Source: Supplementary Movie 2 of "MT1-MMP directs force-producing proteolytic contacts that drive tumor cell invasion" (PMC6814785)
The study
The authors look at how invasive human breast cancer cells (MDA-MB-231) interact with fibrous type I collagen. They study invadopodia, actin-based contacts linked to matrix degradation, and their organisation, dynamics and mechanics.

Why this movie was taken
It is part of the basic description of live cells on collagen; no drug treatment is described for it. Cells stably express Tks5-GFP (green), an invadopodia scaffold protein, and sit on a thin layer (about 5-10 µm) of fluorescently labelled type I collagen (magenta). Green and magenta overlap looks white. Curved green structures along collagen fibres are what the paper calls Tks5-positive invadopodia. Spinning-disk confocal imaging, one image per min for 1 h; printed clock is hr:min and starts with the movie, not at plating. Scale bar 10 µm. The supplement mentions boxed regions, separate-channel insets and red arrowheads marking events chosen by the authors; these are not visible in the first and last frames.

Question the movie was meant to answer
How do the Tks5-positive structures and the collagen fibres associated with them behave over one hour, in shape, position and continuity?

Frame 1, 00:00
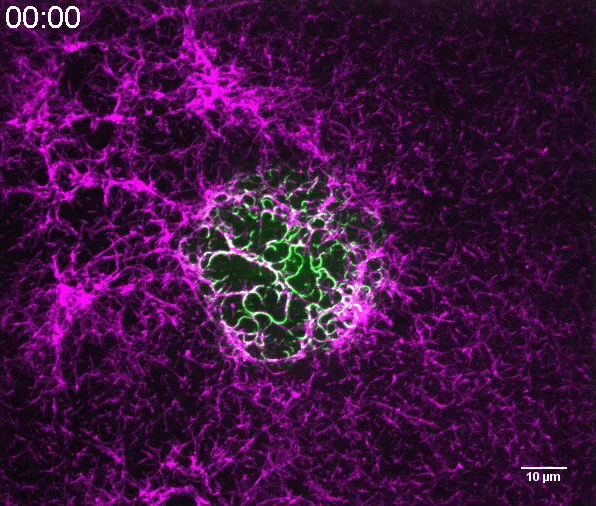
An invasive breast cancer cell is sitting on a thin layer of fibrillar collagen and has already built an extensive invadopodial network against it. Tks5 is a scaffold that, from other work, is recruited by membrane phosphoinositides and helps activate the machinery that assembles branched actin, while the protease MT1-MMP is present at the same contacts to cleave collagen (PMC7480108). On fibrous collagen these contacts follow the fibres instead of forming the dots seen on gelatin. The movie asks whether, over an hour, such contacts stay put, bend, expand or break, and whether their fibres do the same.

Remodelling is well under way at clock zero. Across its underside, roughly 45 µm wide, the cell holds Tks5 in arcs, loops and near-complete rings, many coinciding with curved collagen, whereas fibres away from the cell are mostly short and fairly straight. Collagen is sparse inside the loops and compacted along parts of the cell margin, so fibres have probably been cut, pushed aside or both; one frame cannot separate these. Some central arcs carry Tks5 with little collagen signal, perhaps where fibres are thinned or out of focus. Bundled, hole-riddled collagen beside the cell suggests earlier remodelling, by this cell or unlabelled neighbours.

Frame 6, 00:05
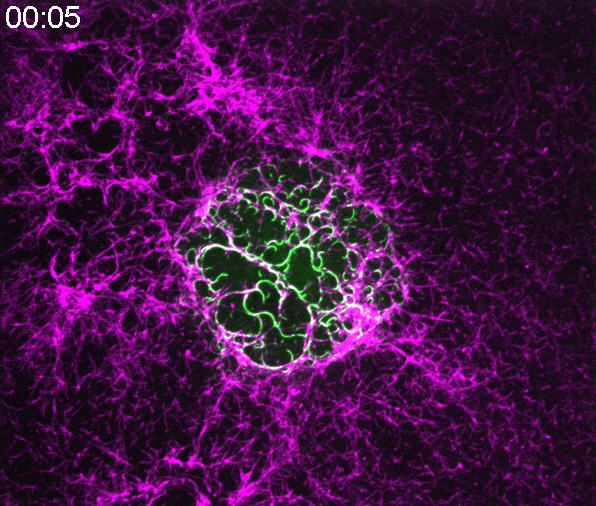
The cell's invadopodial network is expanding outward and reshaping its fibres within minutes. Tks5-lined loops advance by up to about 6 µm on the side facing sparser collagen, with smaller extensions elsewhere, and new loops open near that edge. In the centre, neighbouring Tks5 arcs bow apart around a widening clearing. Below it the cell re-routes a contact. A U-shaped contact that at first runs up the adjacent straight strand spreads by 00:04 along a second collagen strand that already led to the clearing's right wall, while Tks5 on the lower part of the straight strand thins to puncta. What remains is an S-shaped arc, so losing the U need not mean a fibre was cut. A short hooked strand now ends inside the large clearing, which could be a cut end or a strand leaving the focal plane. The thick fibre crossing the cell stays intact, but the curved wall joined to its outer end arches outward by two to three micrometres, so even the stoutest collagen is being bent.

Probably Arp2/3-driven actin growth pushes on the fibres while MT1-MMP weakens them; neither is labelled. Collagen also compacts along the lower margin, and radial tracts become clearer beyond it. That hints at force reaching past the cell, by pushing or traction, although a small focus change may contribute.

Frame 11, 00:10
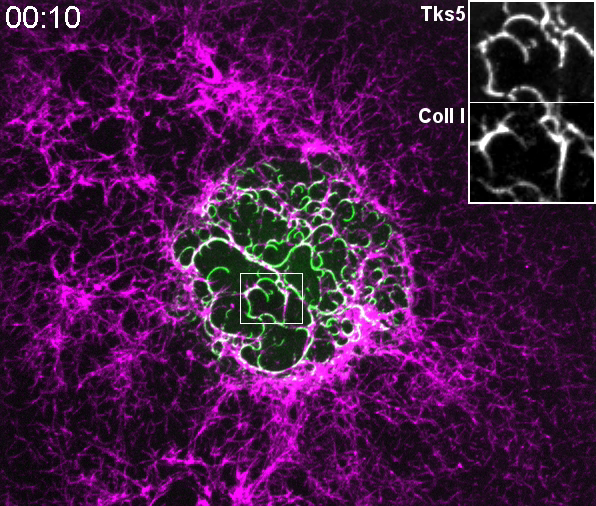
The invadopodia keep pushing fibres apart and opening clearings, and contacts and fibres now lose continuity in different places. Below the crossing fibre, the S-shaped arc bows and its lower limb is displaced by a micrometre or two toward the cell centre as the clearing beneath it widens. Tks5 withdraws from most of that limb by 00:09-00:10 although its collagen still runs unbroken to the right wall. The hooked strand in the large clearing does the opposite: it draws out into a freer, more curved arc that keeps its Tks5 but shows almost no collagen. The separate channels also show Tks5 continuing along one side of the boxed loop where collagen fades, and marking a curled free end with only faint collagen. That fits cleavage or thinning of a fibre under the contact, though tilting out of focus remains possible. The adjacent straight, collagen-rich strand carries Tks5 mainly on its upper part, so engagement is selective.

Loops also swell outward at several margins and small arcs curl tighter. The thick crossing fibre stays whole while the curved wall joined to it arches outward by another micrometre or so. Probably actin assembly along each contact pushes fibres outward, and proteolysis frees ends that then curl.

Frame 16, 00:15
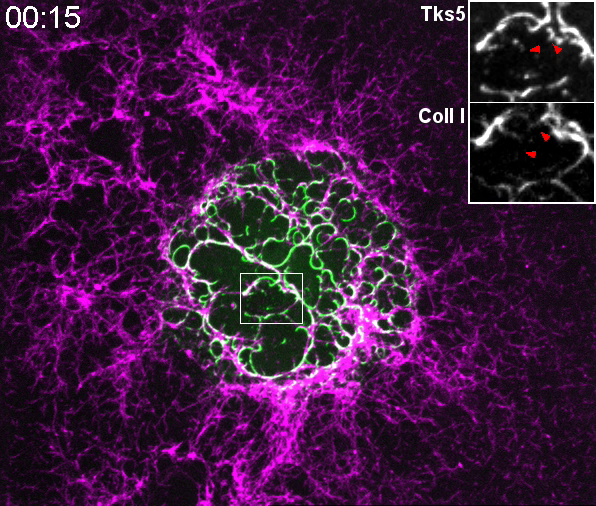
The invadopodia have carried a fibre past its breaking point, and the contact goes with it. In the boxed loop, the Tks5-lined left limb sweeps inward for about three minutes while its collagen thins. Tks5 already has a gap at the foot of this limb by 00:11-00:12, but at 00:13 a faint collagen strand still reaches the lower fibre. By 00:14 that strand is reduced to a short fragment, and by 00:15 both this arc and the neighbouring hooked arc are largely gone, leaving scattered Tks5 puncta. Two clearings thereby merge. Gradual bending followed by abrupt loss suggests that force broke a fibre already weakened by proteolysis. The remnants may have recoiled out of focus, but loss from both channels supports local breakage and contact disassembly. The persistence of Tks5 noted earlier was therefore temporary.

The adjacent straight strand is driven outward without breaking, perhaps because it is thicker. Its upper half is pressed against the neighbouring right-hand wall, and its lower half now slants back to the lower fibre as a thin link. The free arc in the large upper clearing has also vanished, while new loops push into the matrix at the lower-left margin and the thick crossing fibre holds.

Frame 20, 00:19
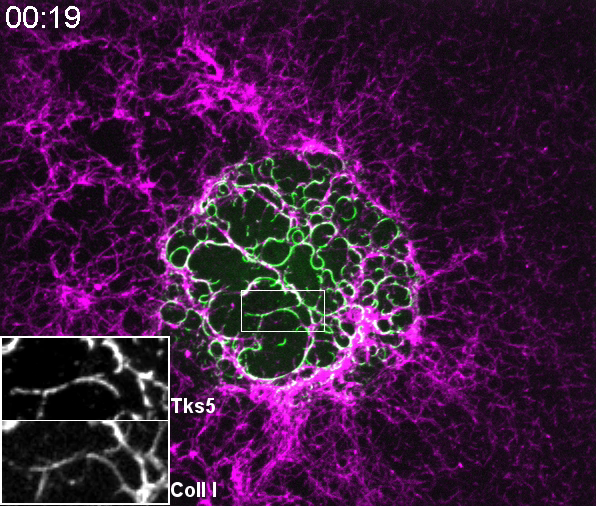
The cell is now loading Tks5 onto a fibre bordering the clearing left by the broken arc, turning patchy contacts into a longer invadopodium. At 00:15 Tks5 marks this lower fibre in separate segments. These join over the next two to three minutes, and by 00:19 Tks5 follows an almost continuous arch and a short side branch. Contact is still selective: the collagen strand linking the arch to the neighbouring thick fibre carries little Tks5. As coverage fills in, the arch bows modestly into the vacated space, with its collagen still continuous. New actin assembly along the fibre would explain this bend, though loss of an opposing pull after the break could contribute. Here, Tks5 build-up and bending precede any visible break.

At the cell margin, a flattened loop rounds up and widens by about a micrometre, consistent with outward pushing all around it. Elsewhere the network is fairly stable, and the thick crossing fibre holds.

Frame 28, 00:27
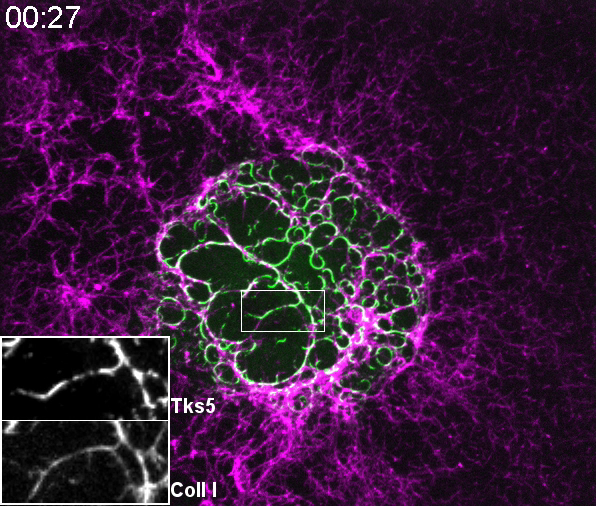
The cell re-routes its invadopodium from one fibre to another instead of simply lengthening it. Between about 00:20 and 00:23, Tks5 leaves the descending limb of the boxed arch and fills the linking strand that was almost bare at 00:19, so the contact now joins the thick crossing fibre. Collagen in the abandoned limb is still visible, so losing Tks5 does not require losing the fibre. Tks5 probably reassembles locally from a cytosolic or membrane pool, although the contact could also slide across the junction.

At the other end, Tks5 leaves the side branch but persists on a tip whose collagen fades, while the remaining collagen relaxes into a smooth arch. That fits thinning or severing at the tip, though defocus is possible. The main arch has not broken.

Meanwhile loops on the left margin round up and widen by a micrometre or more, another bulges at the top, and small rings appear in the compacted lower collagen, so outward pushing continues as the thick fibre holds.

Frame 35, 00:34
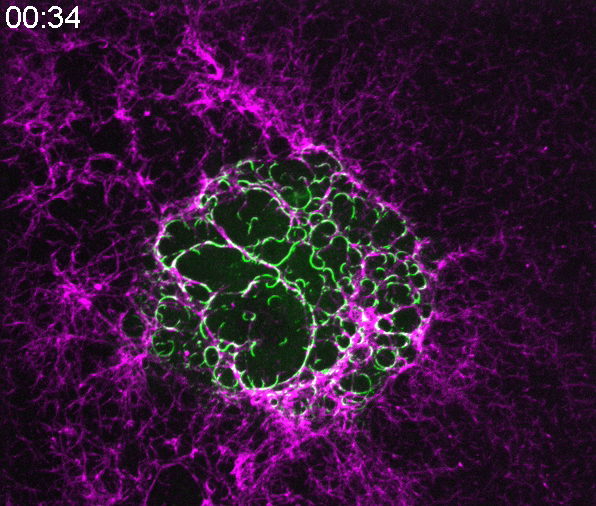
The arch loaded with Tks5 since 00:19 now breaks, and its collagen fails before its invadopodium does. Collagen is continuous at 00:28, looks thin mid-span at 00:29, and by 00:30 fades to near background over one to two micrometres that Tks5 still bridges. At 00:31 the span springs about a micrometre outward, its Tks5 falls into a row of puncta and its collagen is weak over several micrometres. By 00:32 it has collapsed: one collagen stump has swung back carrying a curled piece of Tks5, the linking strand is no longer visible, and Tks5 on the adjoining thick fibre has become patchy. Because Tks5 stayed in focus across the gap, real severing is more likely than tilting. Probably MT1-MMP thinned the fibre while actin assembly kept it bent under load; the scaffold held briefly, then came apart without its support. The quick outward jump before the collapse fits a loaded fibre giving way.

The break joins two clearings into one, spotted with short Tks5 arcs and a tiny ring, probably remnants curling up. The thick fibre survives as its wall. Near the lower-right margin, arcs open into rounder loops, so expansion continues elsewhere.

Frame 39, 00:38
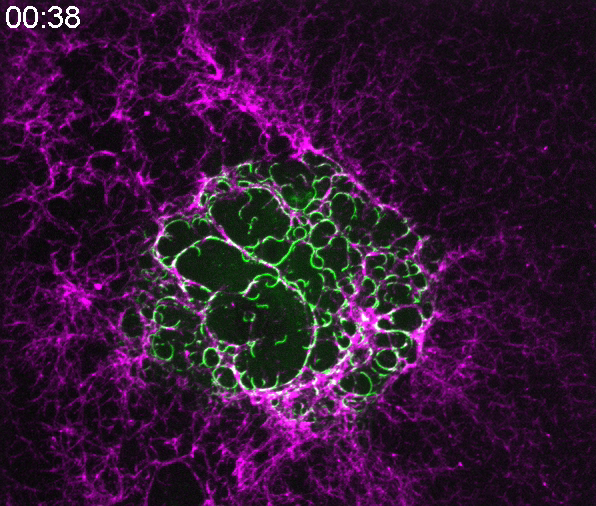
After the break, the cell's centre is occupied with turnover of the detached invadopodial remnants. In the merged clearing, one free Tks5 arc with little detectable collagen changes from a curved cap to a shallow cup by 00:36, then to a short, nearly straight bar by 00:37-00:38. A second arc shifts and flattens more modestly, while the tiny ring stays close to its collagen strand. Free remnants therefore do not simply keep curling. Without a taut fibre to hold it, a contact can probably rotate, straighten or disassemble, though tilting could also shorten its outline.

The thick crossing fibre and the wall of the merged clearing keep their shape, and Tks5 on that wall, patchy just after the break, becomes more continuous again, so pushing and resistance are probably close to balance there. The balance does not hold everywhere: the upper wall of the neighbouring large clearing, joined to the outer end of the crossing fibre, bows outward by about a micrometre with both Tks5 and collagen still on it. Near the compacted collagen at the lower-right margin, a loop opens wider and gains a more continuous Tks5-lined edge, consistent with continued local expansion against softer or weakened matrix.

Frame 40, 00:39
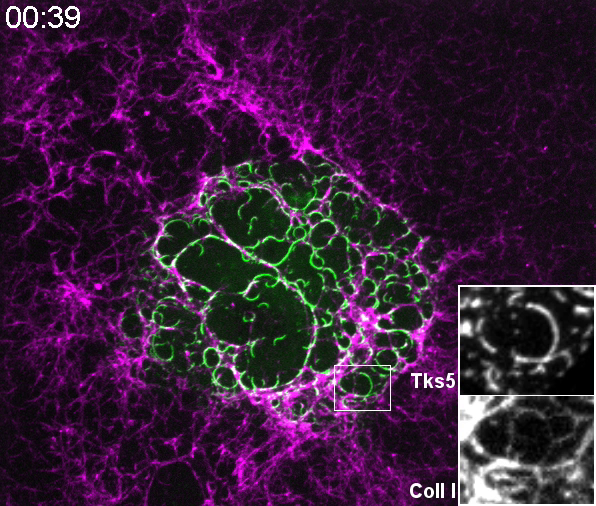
The invadopodial network barely changes in this minute: the large clearings, the thick fibre and the free Tks5 remnants keep essentially the same form. That fits the slower phase after the break, with pushing and fibre resistance still roughly matched.

The separate channels now show how the cell is engaging a loop at its lower-right margin, probably the one that had been widening. Tks5 forms a nearly continuous C-shaped contact along the outer and lower sides. The collagen beneath is uneven, substantial along the lower side but faint along the outer limb, so that limb may be held by a thin or already partly digested fibre, although defocus could also dim it. A fine collagen strand crossing the same clearing carries only a few Tks5 puncta, so engagement remains selective. If actin assembly is pushing the C-shaped contact outward, its thinly supported limb is a plausible place for further bending or breakage, but neither is visible yet.

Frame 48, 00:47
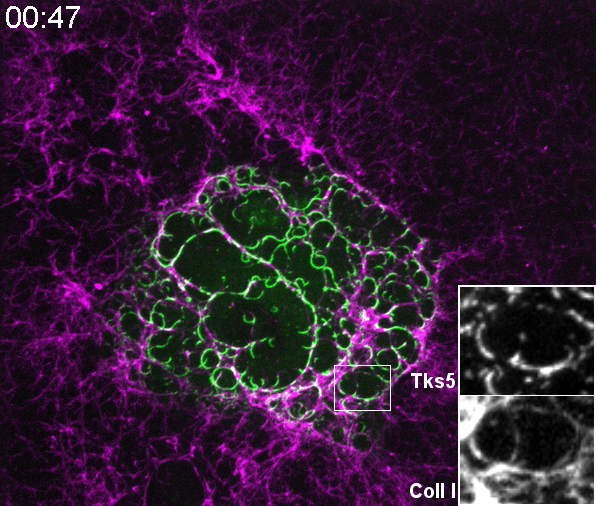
The invadopodium at the lower-right margin pushes through its thinly supported limb and settles against the next layer of collagen. Until 00:43 the C-shaped Tks5 contact persists while the collagen under its outer limb grows fainter. By 00:44 that limb has opened, both Tks5 and collagen are gone from its old path, and two clearings have merged. Within minutes the rim is a smooth collagen oval about 2 µm farther out, with Tks5 strongest along its lower edge and patchy elsewhere. The abrupt opening fits breakage of a fibre probably thinned by MT1-MMP and loaded by actin assembly, though one-minute sampling cannot show whether scaffold or collagen gave way first.

The fine crossing strand survives with only Tks5 puncta and bows into the enlarged space, so fibres can bend without a continuous contact, probably through forces from their neighbours.

Faint Tks5 arcs now appear beyond the lower margin, suggesting new matrix is being engaged, while the thick central fibre holds.

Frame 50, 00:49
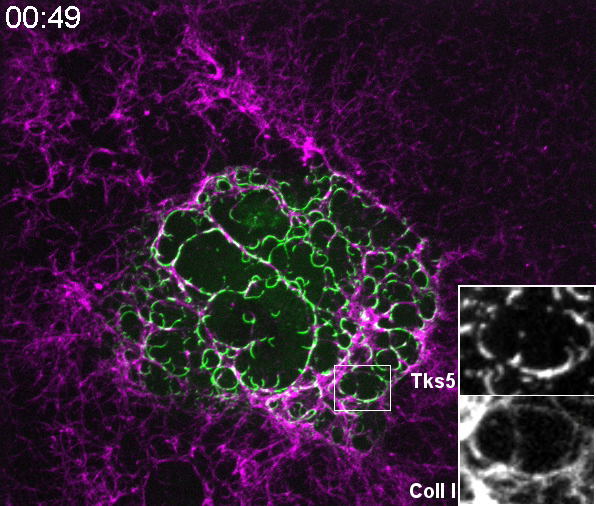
The invadopodium rebuilds along the new rim of the lower-right loop, two to five minutes after the old limb opened. At 00:47 Tks5 covers mainly the lower edge, with separate segments higher up. By 00:49 the upper outer segment extends down the outer side and nearly meets the lower arc, whose end now forks into a short inward hook. The rim itself hardly moves, so scaffold recruitment is running ahead of any fresh displacement, as it did on the arch that later broke. Probably the cell is re-engaging the collagen it was pushed against, by local assembly or by existing segments sliding together.

The crossing strand, still carrying little more than a Tks5 punctum, becomes fainter and its lower part is hard to follow by 00:49. Thinning or loss of tension could explain this, but the neighbouring collagen also blurs slightly, so a focus shift is equally possible and I would not call it severed.

Elsewhere the thick fibre, large clearings and most detached remnants hold.

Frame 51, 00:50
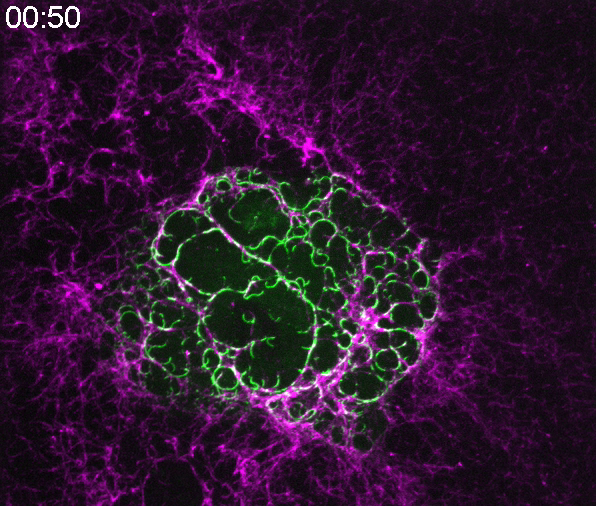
The invadopodial network holds its form over this minute. The lower-right loop keeps its rounded rim and its strongest Tks5 along the lower edge, with no new opening, so the re-engaged contact and the collagen behind it are roughly balanced for now. The large clearings, the thick fibre and the small detached Tks5 arcs also persist, which shows that even remnants with little collagen can outlast a minute.

The matrix beyond the right side of the cell is now unobstructed. Collagen is dense against the outermost loops and forms a diffuse, tangled zone beside the lower-right margin, then gives way to finer, sparser fibres. No comparable Tks5 arcs lie in that outer matrix, so this cell's remodelling machinery remains confined to its own footprint. The dense border fits fibres being pushed outward and packed by expanding loops, but cell traction or uneven collagen present from the start could also produce it, and a single view cannot tell these apart.

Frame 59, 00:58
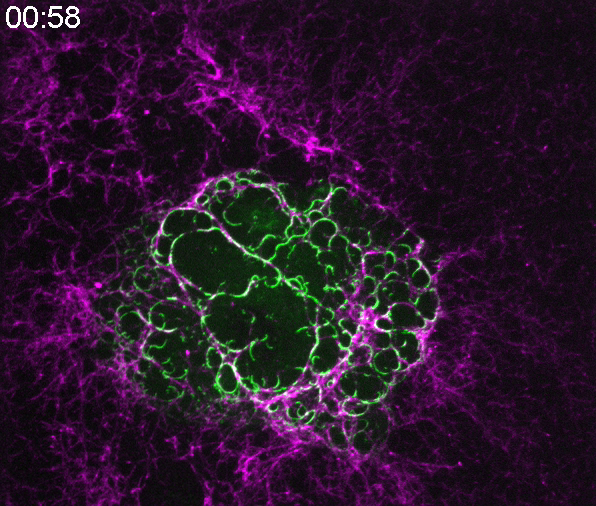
The cell is shifting its contacts away from one side while its older central contacts wear down. Along the upper-right margin Tks5 loops fade to a few short pieces and leave bare collagen rims, so the cell is letting go there. Beyond the lower margin Tks5 arcs become clearer, supporting engagement of new matrix on the opposite side.

The long-lived right wall of the merged clearing, which continues from the thick crossing fibre, changes too. Through 00:54 it is a fairly smooth arc with Tks5 along most of it. From about 00:55 Tks5 on its upper stretch breaks into puncta although collagen still crosses that stretch, so the contact is being lost without the fibre being cut. Lower down the wall bends by about 0.7 µm away from the merged clearing and into the neighbouring loop. The bend points toward a thin strand attached on that side, so either pushing from the clearing or a pull through the strand could cause it.

Nearby, a small Tks5-lined triangle closes between 00:50 and 00:53 as its thin lower side swings up against the thick upper side, which fits a strand released at one end. The tiny remnant ring, already an open cup, abruptly loses most of its Tks5 between 00:55 and 00:56, leaving puncta on its collagen strand. The main crossing fibre still holds.

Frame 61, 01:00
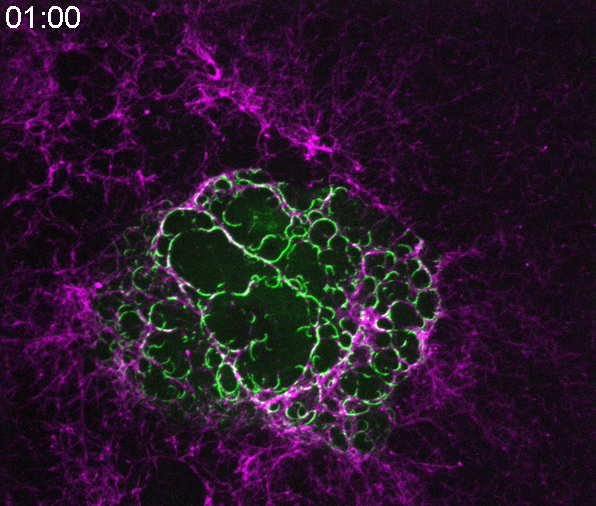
The cell is still opening new space at the end of the hour, now right beside its most durable fibre. Just above the thick crossing fibre, two wavy, nearly adjacent Tks5 strands bow apart: one arches up into a dome while the other straightens and swings toward the fibre, leaving a rounded clearing between them by 01:00. Both keep their Tks5 but show only a thin collagen line, so actin assembly is probably pushing apart contacts on thin or partly digested fibres, although release of a local tether could also do this.

The weakened right wall of the merged clearing does not collapse. At its upper bend Tks5 partly fills in again, but the stretch just below stays beaded while collagen still crosses it, so scaffold recovery is at most local and I still would not call the wall severed.

Most other loops and free arcs hold, as does the crossing fibre. Over the hour, then, contacts and fibres often bend together, but their fates can separate: Tks5 leaves intact fibres, briefly bridges a break, or persists where little collagen is detectable.

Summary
This breast cancer cell remodels collagen through fibre-bound, Tks5-rich invadopodia that appear to combine pushing with fibre weakening. From other work, Tks5 supports actin assembly and MT1-MMP provides proteolysis at these contacts (PMC7480108); neither was labelled here.

At 00:00 a network of arcs and loops already spans about 45 µm. It spreads quickly at first, reaching nearly 60 µm by 00:15, then mainly toward the left and lower margins, reaching about 78 by 65 µm at 01:00; its area roughly doubles, from about 1,700 to 3,700 µm². Loops swell, curve their fibres and merge as walls fail.

One loop wall breaks at 00:13-00:15. Tks5 then loads onto a neighbouring fibre by 00:19, shifts to a linking strand by 00:23, and that arch breaks at 00:30-00:32. A third wall opens at 00:43-00:44, and Tks5 recoats the new rim by 00:49. Detached arcs change shape or disappear over minutes. The straight stretch of a thick crossing fibre lasts the hour and shifts only about a micrometre, whereas the curved wall joined to its outer end bows out by about 3 µm in the first ten minutes and again after 00:34.

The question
The movie answers this clearly for shape and position, and partly for continuity. Tks5 contacts and their fibres bend, swell outward and move together by micrometres (00:00-00:15). Some then lose continuity: walls break at 00:13-00:15, 00:30-00:32 and 00:43-00:44, merging clearings, while thicker fibres persist. The two components can also separate: Tks5 leaves intact fibres (00:09, 00:20-00:23, 00:55), briefly bridges a collagen gap (00:30), and remains in arcs with little detectable collagen (00:38).

This movie alone does not prove what causes this. Actin, protease activity and force were not measured, single-plane imaging can mimic breaks, and collagen signal dims by about half overall, so "collagen-poor" does not mean collagen-free. Single companion movies from the study point the same way: with the MMP inhibitor GM6001 Tks5 rings persist but their footprint hardly grows, and after the Arp2/3 inhibitor CK-666 the long arcs shrink to short pieces.

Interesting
1. The invadopodial footprint shifts direction. Its upper edge stops advancing by about 00:20 and retreats by about 6 µm, with Tks5 loops disappearing along the upper and upper-right margin mostly after 00:38 and leaving a collagen rim, while new arcs appear at the left and lower margins. Its centre moves about 11 µm over the hour. The cell may be polarising or starting to migrate. I am fairly sure of the shift, not its cause. Longer imaging with membrane and Golgi markers would test it.

2. Free Tks5 arcs stay curved with little collagen. The contact may hold its own curvature, or a thin, dim fibre may remain. Curvature matters because one proposed model has friction in the curved actin meshwork help growing filaments push the fibre (PMC7480108). Confidence is moderate. Correlative electron microscopy, or laser-cutting fibres with and without Arp2/3 inhibition, would separate these.

3. A diffuse Tks5 patch appears inside upper clearings, first in one at about 00:32-00:40 and then in the larger neighbour from about 00:42 to 01:00, away from any clear fibre. It could be a reserve pool, a membrane ruffle or a vesicle-rich region entering focus. Confidence is low. Z-stacks with membrane and MT1-MMP markers, plus photoactivatable Tks5, would show whether it feeds new contacts.

